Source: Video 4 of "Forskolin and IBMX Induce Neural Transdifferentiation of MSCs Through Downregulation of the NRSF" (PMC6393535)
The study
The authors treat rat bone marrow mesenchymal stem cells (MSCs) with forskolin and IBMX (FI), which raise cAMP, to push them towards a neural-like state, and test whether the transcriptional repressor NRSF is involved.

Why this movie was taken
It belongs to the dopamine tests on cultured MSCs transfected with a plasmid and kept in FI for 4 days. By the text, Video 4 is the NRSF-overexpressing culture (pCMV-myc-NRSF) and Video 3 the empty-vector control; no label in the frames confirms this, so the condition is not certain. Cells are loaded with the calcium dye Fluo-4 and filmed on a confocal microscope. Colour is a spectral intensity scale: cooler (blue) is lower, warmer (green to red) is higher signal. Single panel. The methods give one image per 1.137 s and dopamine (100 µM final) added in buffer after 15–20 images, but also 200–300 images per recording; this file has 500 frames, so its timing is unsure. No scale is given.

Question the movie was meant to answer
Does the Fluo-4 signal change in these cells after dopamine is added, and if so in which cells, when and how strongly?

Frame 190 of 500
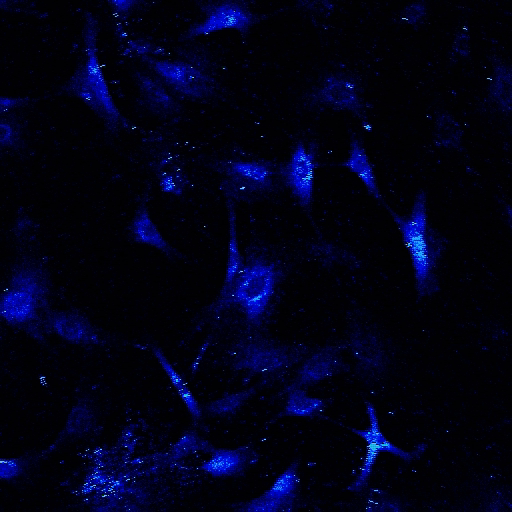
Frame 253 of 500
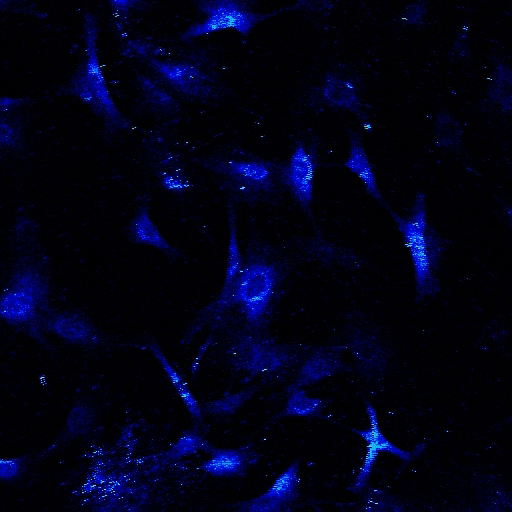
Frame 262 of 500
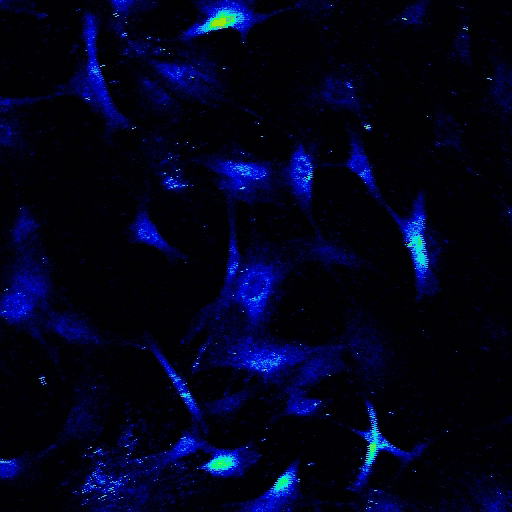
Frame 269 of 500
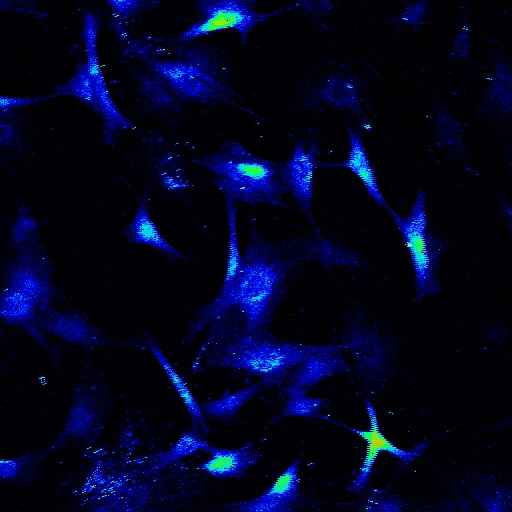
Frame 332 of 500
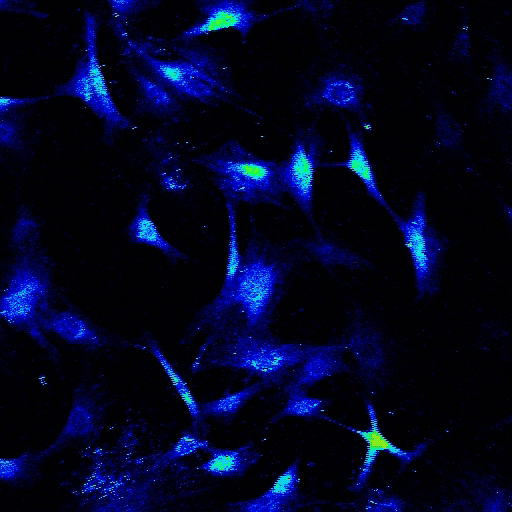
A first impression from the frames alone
Calcium rises almost together in distant cells long after the expected dopamine time. Seen: separated cells turn upward within about frames 251-254 after a mostly quiet period, and recruitment continues to about 290. Known: the methods put dopamine at images 15-20. If file frames equal images, the lag exceeds 230 frames, too slow for simple direct GPCR-to-IP3 signalling. Inference: either dopamine was added much later in this file, or the trigger is secondary (released ATP, fluid shear, a slow cAMP-dependent step). The companion movie, probably the control, is also quiet past frames 15-20, so the timing problem may affect both recordings.

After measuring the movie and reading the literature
Late calcium surge follows a second image disturbance
In one recording of cells reported to have almost lost their dopamine response, 49 of 54 raise their calcium late, after the published graph stops and just after a second small disturbance of the image, which points to an undescribed second addition or knock, though what that was cannot be told from the movie.

What cannot be tested comes first: no log, vehicle control or blocker is available, so the cause of the late rise is inference from one movie.

Video 4 shows stem cells made to overexpress the repressor NRSF, treated with forskolin and IBMX and given dopamine. The paper reports that they almost lose dopamine sensitivity. The late, nearly simultaneous calcium rise is real. Only 7 of 54 traced cells had risen by 20% up to frame 250; 49 of 54 had by frame 290. Onsets span frames 252-271 and the median signal roughly doubles. Debris and background stay nearly flat, and there is no join at frame 250.

A second measurement bears on the timing. In bright pixels that gain no signal, the image pattern is disturbed at frames 37-42 and 238-246; the twelve strongest outliers of frames 1-285 fall there. A template from before the rise also shows a dip in gain at 243-246. Early disturbances appear in Videos 1, 2 and 5, where an addition is expected. I infer dopamine near frame 40 and a second addition, perhaps ATP (listed in Methods), or a jolt, near 242.

Several measurements weaken this. Video 3 shows almost no disturbance although dopamine was added, and Videos 1, 2 and 5 show isolated outliers of z -4 to -5 with no known addition. The position step is only 0.1 px. The earliest cells are already 2-5% up during the disturbance. A small position effect exists (p 0.01-0.03). Fig. 6A counts time from dopamine near frame 1, not 40. No other movie repeats the late pair (0 of 4). I put an external trigger at 0.70.

Fig. 6A is this field, which settles the condition. Fig. 6B stops at about frame 234 by cell 1, or 205-218 by cell 3, before the rise either way. Within that window the paper's contrast holds in my counts: 7/54 here against 35/63 in the vector control, near the plotted 7% and 48%. What is left out is the later response of 49/54 cells. If it was a positive control it helps the paper; if it was more dopamine, 'abolished' is too strong.

The reader's idea of a later or secondary trigger is partly supported; a 230-frame dopamine lag is not excluded but less likely (0.13). Real time is unsettled: the plot implies 0.25 s per frame, Methods 1.137 s. ATP release and nucleotide responses in MSCs are known, so the rise is probably ordinary biology with an unreported trigger.

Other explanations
1. Very late response to dopamine added before frame 45 (0.13). For: 49/54 cells really rise; Fig. 6A puts dopamine near frame 1. Against: in Video 2, 27/33 cells cross threshold, median frame 47, close to its disturbance; only 7/54 here in 200 frames; a disturbance sits at the start of the late rise.
2. Self-generated ATP signal or cell-to-cell spread with no external trigger (0.12). For: human BM-MSC have ATP-dependent spontaneous oscillations; a nominal position effect (p 0.01-0.03, R2 <=0.18); earliest cells may lead the disturbance's end. Against: pair distance rho <=0.06; disturbance seen in pixels that do not gain signal.
3. First dopamine only at about frame 240 (0.10, within the external class). For: strong response. Against: Fig. 6A labels frames about 100 and 132 as t = 25 and 33 after dopamine.
4. Joined recordings with an unseen gap at 250 (0.03). For: 500 frames against 200-300 images in Methods. Against: adjacent differences at 249-251 normal (z -1.5 to -2.1).
5. Focus or display artefact as the whole cause (0.02). Against: debris flat, cells rise at different times.

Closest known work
PMC6393535 (source, opened in passages): same movie, early window only.
Nearest known: PMC5597679 (review, opened in passages): human BM-MSC release ATP, more so under flow shear, have ATP-dependent calcium oscillations and respond through P2 receptors; rat BM-MSC receptors also listed. Same: cell type and plausible trigger. Differs: nothing on NRSF, FI or a late event after dopamine. 
PMC6298923 (opened in passages): nucleotides raise calcium in human adipose MSCs, remaining about 25% above baseline. Differs: tissue, and decay faster than this plateau (which counts mildly against plain ATP).
PMC5011778 (opened in passages): 6.9% of adipose MSCs respond to noradrenaline, all-or-nothing. Same: catecholamine response in few cells. Differs: no late rise.
PMC6205812 (abstract only): mechanically released osteoblast ATP excites neighbours.
Left as new: only that this published movie holds a 49/54-cell rise after the plotted window, with a disturbance next to it.

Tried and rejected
Splice at 250/251 (normal differences; z values after 251 are masked by the rise). Focus change (debris steady). Spreading wave (weak but not zero position effect). Addition at frames 15-20 as the only event (no outlier there in this movie). Swapped Videos 3 and 4 (Fig. 6A matches Video 4). Template correlation on all bright pixels was confounded by the rise from frame 251, so repeated on non-responding pixels and against a frame 60-230 template. Phase correlation in 0.05 px steps was too coarse. One script failed. File metadata could not be inspected (a check returned nothing). No calls remained for a further test of how often such disturbances occur by chance.

